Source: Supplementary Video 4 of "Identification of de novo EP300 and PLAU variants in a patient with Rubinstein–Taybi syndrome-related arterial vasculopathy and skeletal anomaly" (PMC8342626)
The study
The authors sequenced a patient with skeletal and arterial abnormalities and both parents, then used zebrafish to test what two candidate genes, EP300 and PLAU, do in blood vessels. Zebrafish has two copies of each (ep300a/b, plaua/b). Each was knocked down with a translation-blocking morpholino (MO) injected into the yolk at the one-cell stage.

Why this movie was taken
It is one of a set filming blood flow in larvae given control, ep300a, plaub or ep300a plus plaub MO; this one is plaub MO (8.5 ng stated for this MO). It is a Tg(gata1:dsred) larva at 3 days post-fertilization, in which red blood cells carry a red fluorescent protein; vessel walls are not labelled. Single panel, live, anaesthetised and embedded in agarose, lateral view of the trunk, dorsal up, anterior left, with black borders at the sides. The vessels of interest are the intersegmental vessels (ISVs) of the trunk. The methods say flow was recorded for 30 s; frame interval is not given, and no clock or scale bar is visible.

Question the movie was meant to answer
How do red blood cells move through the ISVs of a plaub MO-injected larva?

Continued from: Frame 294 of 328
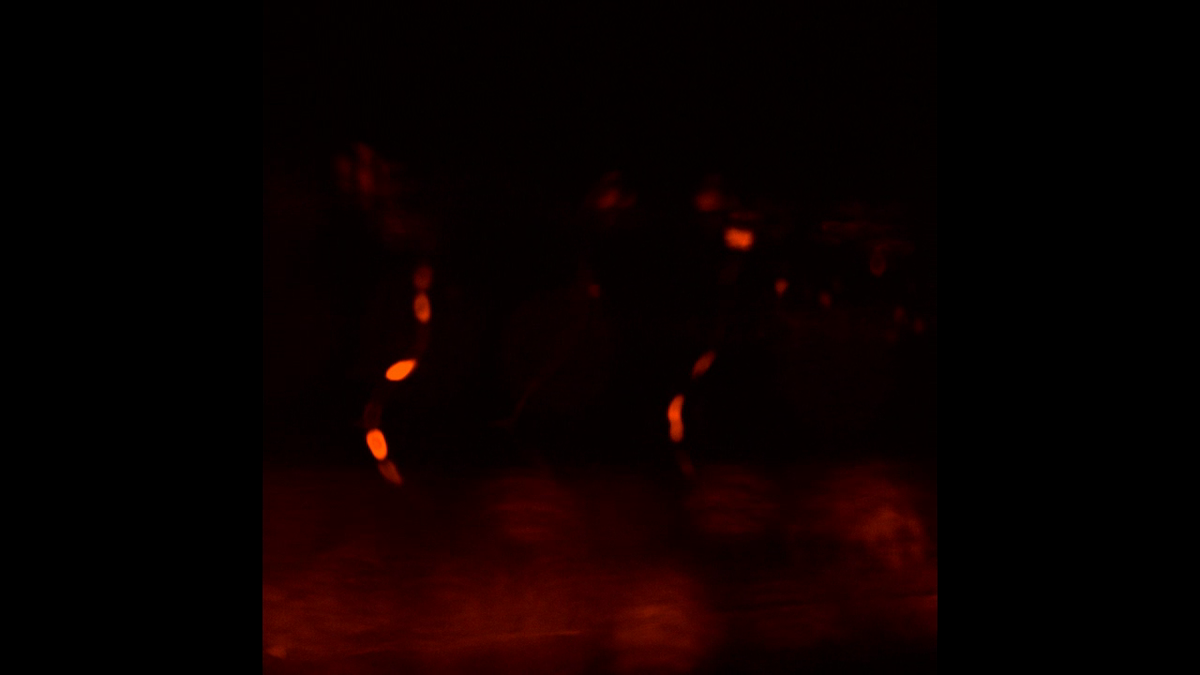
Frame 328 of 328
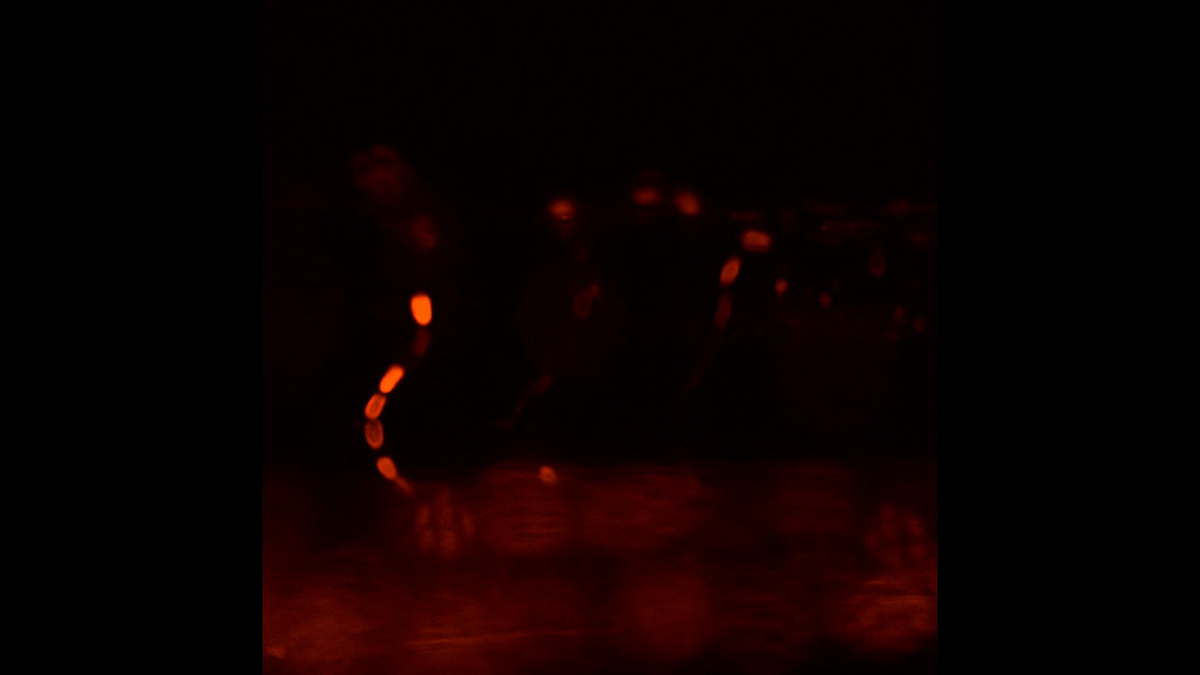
Red cell entry has resumed in the middle ISV, so its empty spell was a gap in supply and the vessel had stayed open. A bright cell enters its root at about 299, climbs to the dorsal end by about 319, then turns anteriorly into the dorsal longitudinal vessel. Dim cells follow, one passing the fixed dorsal spot, which therefore does not plug the lumen, while the next slows beside it. Another cell appears at the ventral root by 326.

The posterior ISV divides its outflow: a cell at its dorsal junction creeps posteriorly while two cells ahead drift anteriorly. Its followers keep climbing and close up behind the junction cell, probably a brief bottleneck as flow slows and splits.

In the anterior ISV, a close-packed file descends without jamming, its leader reaching the axial vein. Dark centres in bright cells as well as dim ones support nuclear exclusion of DsRed.

This plaub MO larva ends with all three ISVs perfused, though unevenly; attributing that unevenness to knockdown needs the control larvae.

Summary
Red cells of this plaub MO larva circulated through three trunk ISVs from first frame to last, showing the channels because only blood is labelled. Cells entered the middle and posterior ISVs at their ventral roots and climbed to the dorsal longitudinal vessel, so these are probably arterial. Cells in the anterior ISV descended toward the axial vein, as in a venous ISV. The heartbeat probably drove a steady pulse of about five frames, near 130 beats per minute if the file spans the stated 30 s. It changed speed by about 30% of the mean in the arterial ISVs and 10% in the venous one, which lagged by about a fifth of a beat. The file repeats a frame about every eleven, which looks like a shared pause but is not one.

Supply was uneven. The middle ISV was nearly empty of bright cells by about 294 and refilled by 328. In the posterior ISV, most bright cells crossed the lower stretch in about 3–9 frames, but took about 14 near 18–31 and 46–59, and about 30 near 229–258. The last was a near-stop of about four beats. No backward flow was detected in any ISV, and no lasting block formed.

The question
In this larva, red cells move through the ISVs mostly in single file, in consistent directions and with the pulse, but slowly and unevenly. Frames 14–19 show entry and ascent, 24–30 and 49–57 two slow spells in the posterior ISV, 234–255 its near-stop while its neighbours kept running, and 256–328 recovery. In the companion control movie, cells are more crowded and move about two to three times faster in an arterial ISV and five to eight times faster in venous ones, if magnification and frame rate match. That agrees with the authors' description of this circulation as slow. It answers only partly what plaub knockdown does: this is one larva against one control, with unlabelled walls and no scale, so lumen width, absolute speed and cause remain unknown. A vessel without cells could still carry plasma. Severe, lasting loss of flow is excluded only in these three ISVs.

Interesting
1. The posterior ISV slowed three times, each time with a bright cell in its lower stretch, and always recovered. In the near-stop, cells in the dorsal longitudinal vessel ahead halted too. A snug red cell raising resistance, as described in zebrafish segmental vessels (PMC5747476), a transient plug, or a small, unstable pressure difference could explain this. Other bright cells passed freely, so the slowing is certain but its cause is not. Imaging kdrl-labelled endothelium with plasma tracer and labelled fibrin or thrombocytes, in control and MO larvae, would separate these.

2. Some cells linger beside a fixed spot high in the middle ISV (27–31, 84–91, 281–283), and at 84–91 the cell behind keeps climbing. Wall contact, a pocket or a lodged fragment could hold them. I am confident of the lingering, not of the reason; labelled endothelium at high magnification would show the lumen there.

3. The pulse reaches the venous ISV, weaker and later. It may travel through the dorsal longitudinal vessel, or arise from pressure changes in the axial vein. I am fairly confident of the lag but unsure of the route. Timestamped high-speed imaging of the heart, aorta, vein and ISVs could measure delays; laser-closing one arterial ISV would test the dorsal route.

4. Red cells differ in DsRed: dim, rimmed cells travel beside bright ones (248, 328). They may differ in maturity or reporter expression, though depth and orientation contribute. I am moderately sure the difference is real. Confocal imaging with a nuclear dye would test it.

